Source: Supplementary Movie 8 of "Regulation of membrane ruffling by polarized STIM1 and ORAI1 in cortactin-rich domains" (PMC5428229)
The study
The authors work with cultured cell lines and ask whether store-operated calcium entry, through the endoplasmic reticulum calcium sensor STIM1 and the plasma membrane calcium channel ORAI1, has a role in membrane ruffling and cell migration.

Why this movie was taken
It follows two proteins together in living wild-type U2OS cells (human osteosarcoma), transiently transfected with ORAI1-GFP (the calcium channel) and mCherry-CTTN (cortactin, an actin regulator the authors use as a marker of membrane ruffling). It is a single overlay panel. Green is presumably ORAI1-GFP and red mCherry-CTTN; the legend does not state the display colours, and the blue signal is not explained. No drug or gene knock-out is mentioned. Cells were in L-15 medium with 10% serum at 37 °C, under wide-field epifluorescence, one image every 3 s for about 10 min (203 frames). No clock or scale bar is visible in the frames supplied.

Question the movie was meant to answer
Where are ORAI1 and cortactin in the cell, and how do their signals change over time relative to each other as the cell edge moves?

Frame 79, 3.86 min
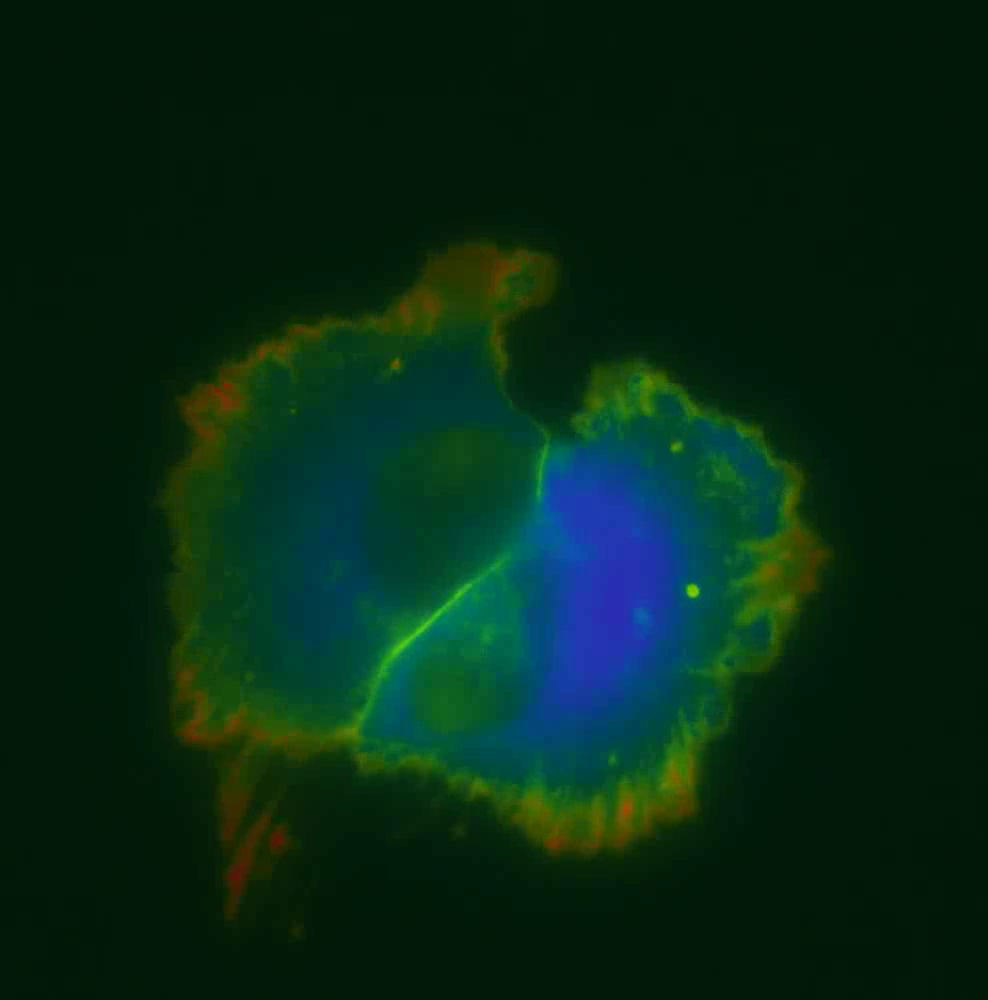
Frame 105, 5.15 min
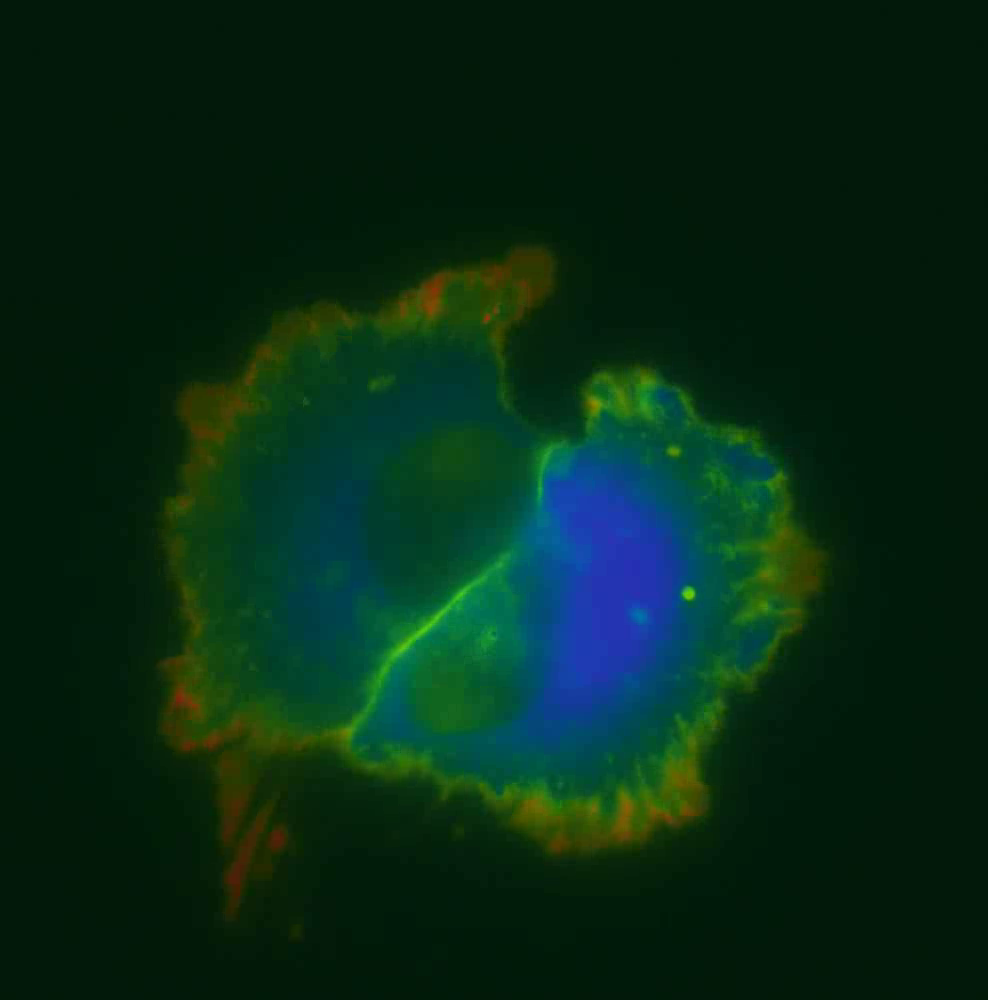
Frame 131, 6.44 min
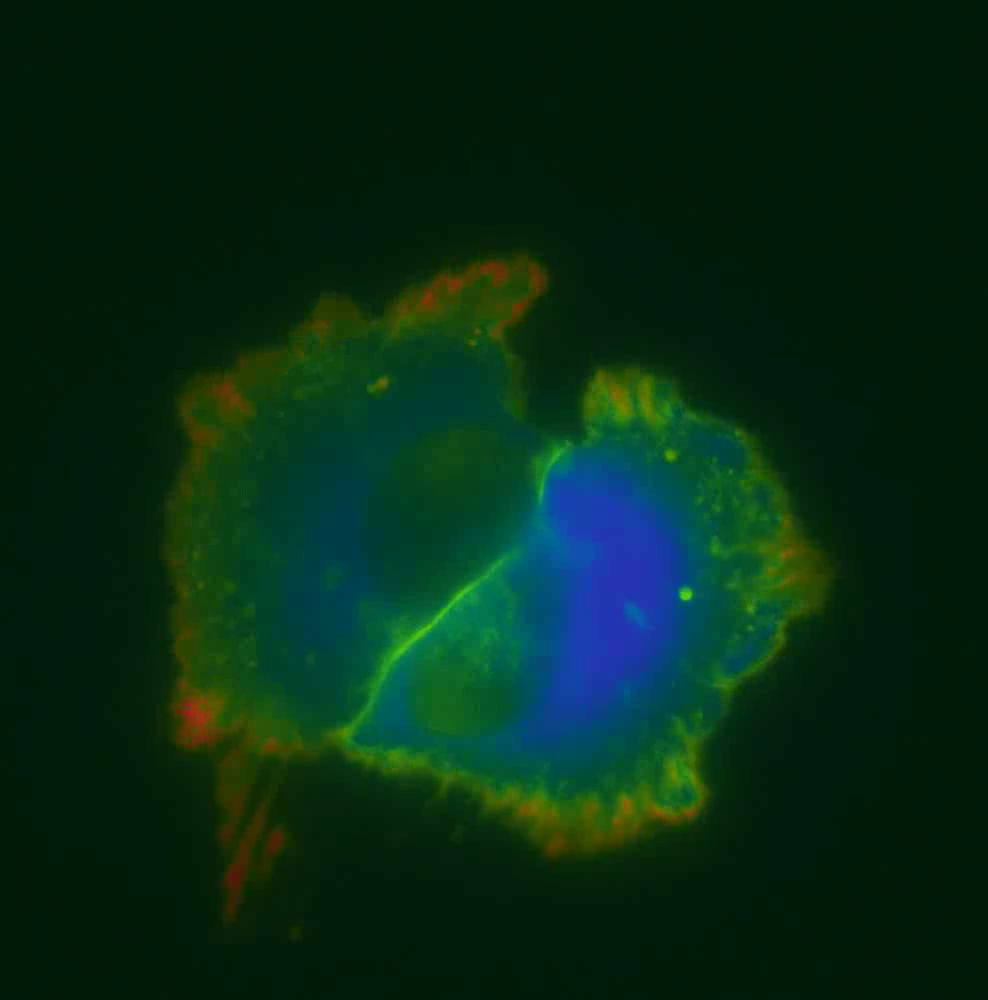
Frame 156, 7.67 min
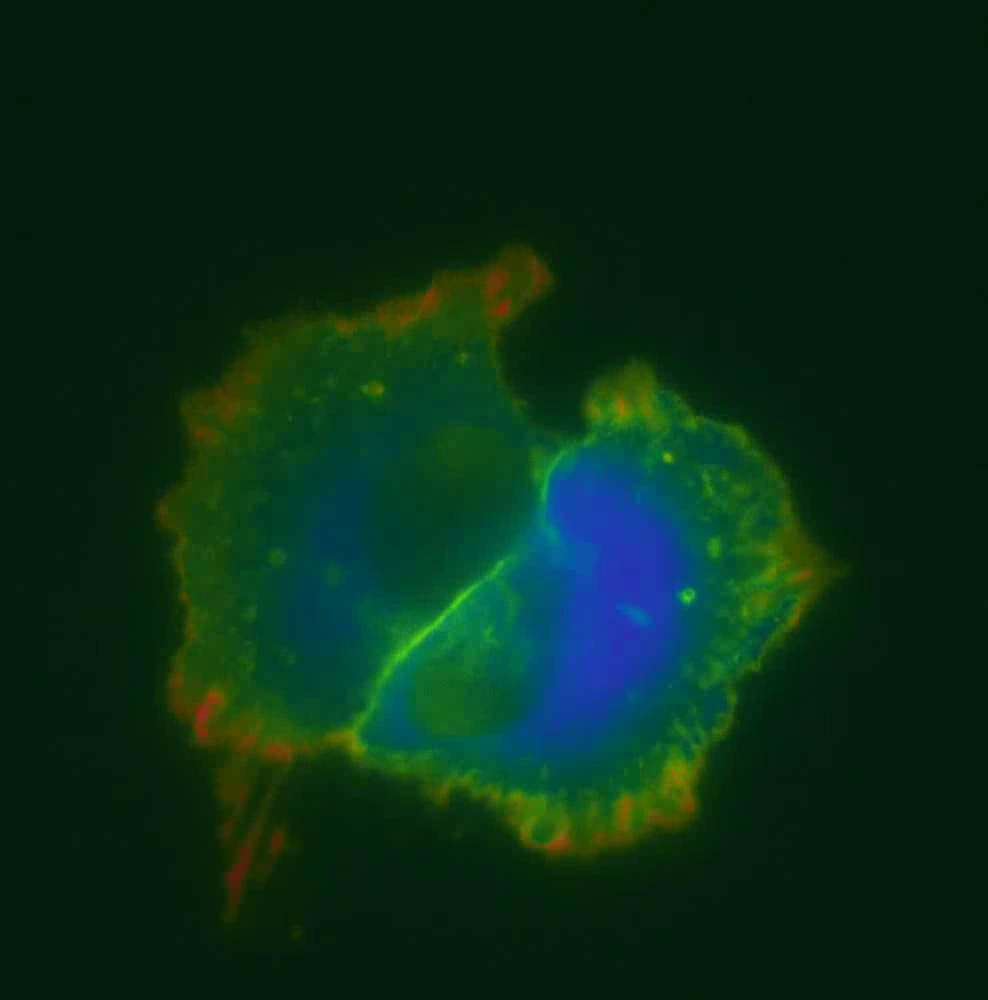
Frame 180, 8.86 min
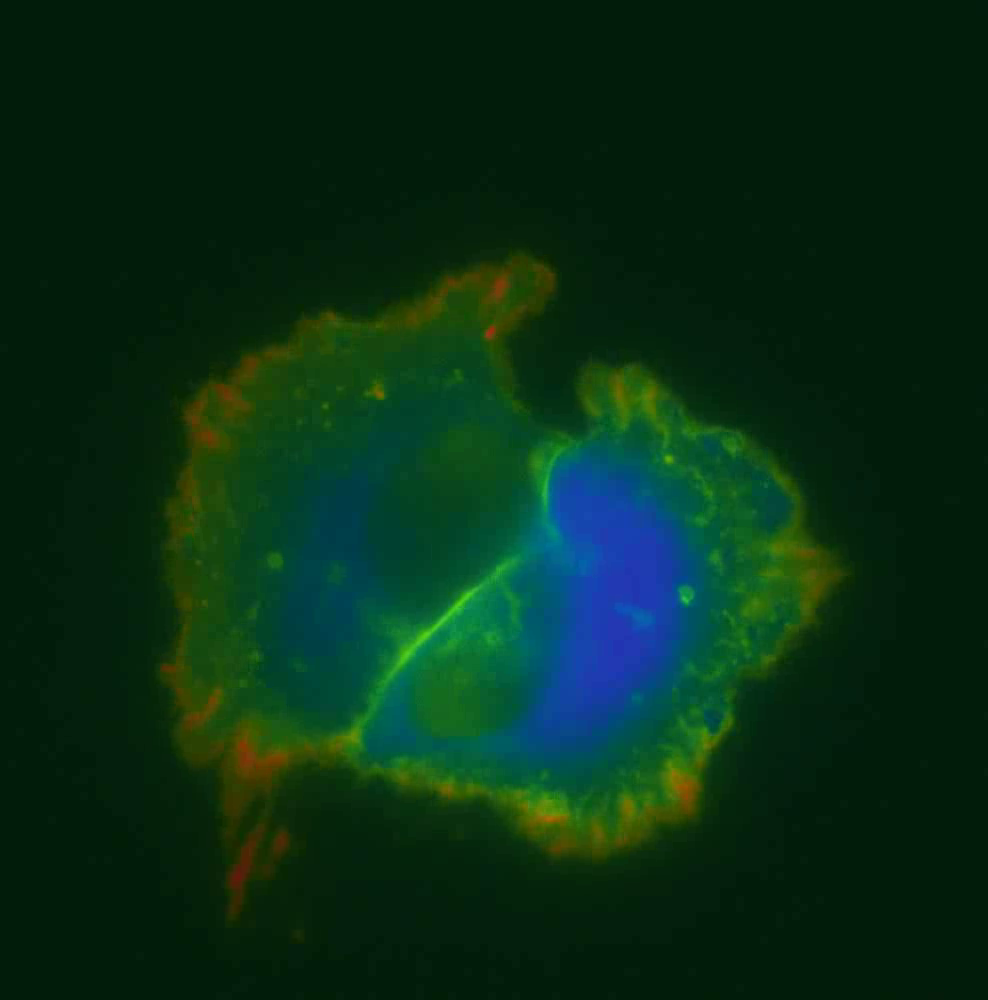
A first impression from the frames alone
Three inward-moving spots are cortactin-rich first and become ORAI1-evident later. Frames, with the notes: spots leave the ruffle base from about 3.0, 4.2 and 8 min and move toward the cell body. Cortactin falls while ORAI1 becomes evident, although the first spot regains cortactin near 6 min. Known: actin-coated macropinosomes can shed their coat after forming at ruffles. Inference: ruffling may carry the calcium channel inward, linking the actin cycle to surface channel number. ORAI1 becoming visible late is not explained by coat shedding alone, since channel in the vesicle membrane should be there from the start. It could mean compaction, fusion with ORAI1-bearing membrane, or better contrast away from the bright rim.

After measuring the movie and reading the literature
Spots real, but colours show a protein ratio
Three spots really do leave one cell's ruffling edge and move inward, but the movie's colours almost certainly show the ratio of the calcium channel to cortactin, so the red spots are channel-rich relative to cortactin from the start and the reported late arrival of the channel is a misreading.

Untested first: the separate ORAI1-GFP and mCherry-cortactin recordings are not available, and nothing in this movie marks fluid uptake or closure. So the true order of the two proteins, and whether the spots are vesicles, cannot be decided.

What is seen is that three of three spots, all in one cell, leave the ruffling upper margin and move inward by about 64, 112 and 49 pixels, always brighter than their surroundings. All three shift from red toward green, and the first turns red again near 6 minutes.

The colours do not mean what the first reader supposed. Red and blue avoid each other in 21 of 21 sampled frames, and pixel colours follow one band from blue through green to red. Figure 7a shows the same cells as a GFP/mCherry ratio, red high and blue low, beside a normal overlay with opposite colours. Decoding the movie as a ratio recovers the cortactin panel: nuclei dimmer than cytoplasm, body brightest, protrusion dim. One sign is weaker than I first wrote: a green hole under red is measured in most frames of the third spot, few of the second and none of the first.

On this reading all three spots start high in ORAI1 relative to cortactin and end lower, and local ORAI1 excess is present in every tracked frame under two brightness models. The late arrival of ORAI1, which made the finding interesting, is therefore not supported. Cortactin gives no common story: its decoded excess rises in two spots and falls in the third, so coat loss cannot be excluded there.

The likeliest biology, inferred only, is ORAI1-bearing membrane moving inward. Entry into thicker, cortactin-filled cytoplasm would lower the ratio, and the surroundings fall too. Two results speak against that as the whole cause: the first spot recovers in steady surroundings, and a control dot in the other cell loses ratio while its surroundings hold steady.

No second movie carries both tags; the two cortactin-only movies opened cannot test the sequence. The paper, in the parts read, does not describe the spots. Its Figure 5 shows ORAI1 puncta inside a fixed-time image of a U2OS cell. Orai1 endocytosis and actin uncoating of macropinosomes born at ruffles are known. Little is left as new. The raw stacks with a fluid-uptake dye would decide it.

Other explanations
1. True overlay, red = cortactin, green = ORAI1 (about 3%). For: the movie legend gives no colours; A and B lack a green hole through most of their tracks. Against: checks.
2. Cortactin coat shedding (about 25% for C; under 5% as a rule for all three). For: C's decoded cortactin excess falls 29.7 to 4.7, while ORAI1 also falls 83.4 to 40.5. Against: the decoded excess rises in A and B. It does not come with ORAI1 gain in C.
3. Dilution: a membrane label loses ratio on entering thicker, cortactin-filled cytosol (about 45% as the main cause of the falling ratio). For: ring ratios also fall, B 1.31 to 0.84, C 1.34 to 1.12, A 1.02 to 0.86 (A mostly early). Against: A recovers with a steady ring; the control dot falls from about 1.25 to 0.84 while its ring stays 0.47-0.59.
4. Real change of ORAI1 or cortactin on the spot, or merging and shape change (about 35%). For: A's reversible change; it elongates and rounds. Against: no raw channels.
5. Focus, swelling or contrast loss (about 15%). For: the control dot, not followed from a ruffle, does the same. Against: A's recovery; continuous PFS focus.
6. Repeated frames or codec as the source of the spots (under 3%): checks.

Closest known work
Nearest opened: PMC7372555 (passages): Orai1 leaves the surface by dynamin- and flotillin-sensitive endocytosis and reaches Rab7 late endosomes. Same: Orai1 internalisation. Differs: antibody uptake in fixed cells, not live ruffles or cortactin.
PMC8590015 (opened, passages): actin-coated macropinosomes emerge at ruffle bases and lose their coat; no ORAI1.
PMC7171199 (opened, passages): same group, U2OS, RAC1-dependent ORAI1 at the leading edge, and ORAI1 in cis-Golgi vesicles with RAC1-T17N; no ruffle-derived spots followed in the passages read.
PMC5428229 (opened, source): same cells, ratio display.
PMC2830936 (opened, only abstract passages returned): GFP-R-Ras endocytosed from ruffles; different cargo.
PMC8418531, PMC7840751 (abstracts only): ratio artefacts at thin edges; Orai1 internalisation in meiosis.
Left as possibly new: only following ORAI1-rich spots inward from ruffles live; weak, because internalisation is not shown.

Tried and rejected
Treating red and green as true channels: reproduces the first reader's sequence but is invalid on a hue scale. My earlier wording that a green hole lies under every red spot: withdrawn after counting. Decoded GFP and mCherry: rest on an assumed brightness rule and a linear hue-to-ratio map, used for direction only. Background hue 140-145 deg suggests camera offset was kept, so dim pixels are biased. Interior high-ratio puncta counts rose from 15 to 33-46 late, but core ratio drifted from 0.63 to 0.795 with a fixed threshold, so no finding is claimed; the three spots are among many.

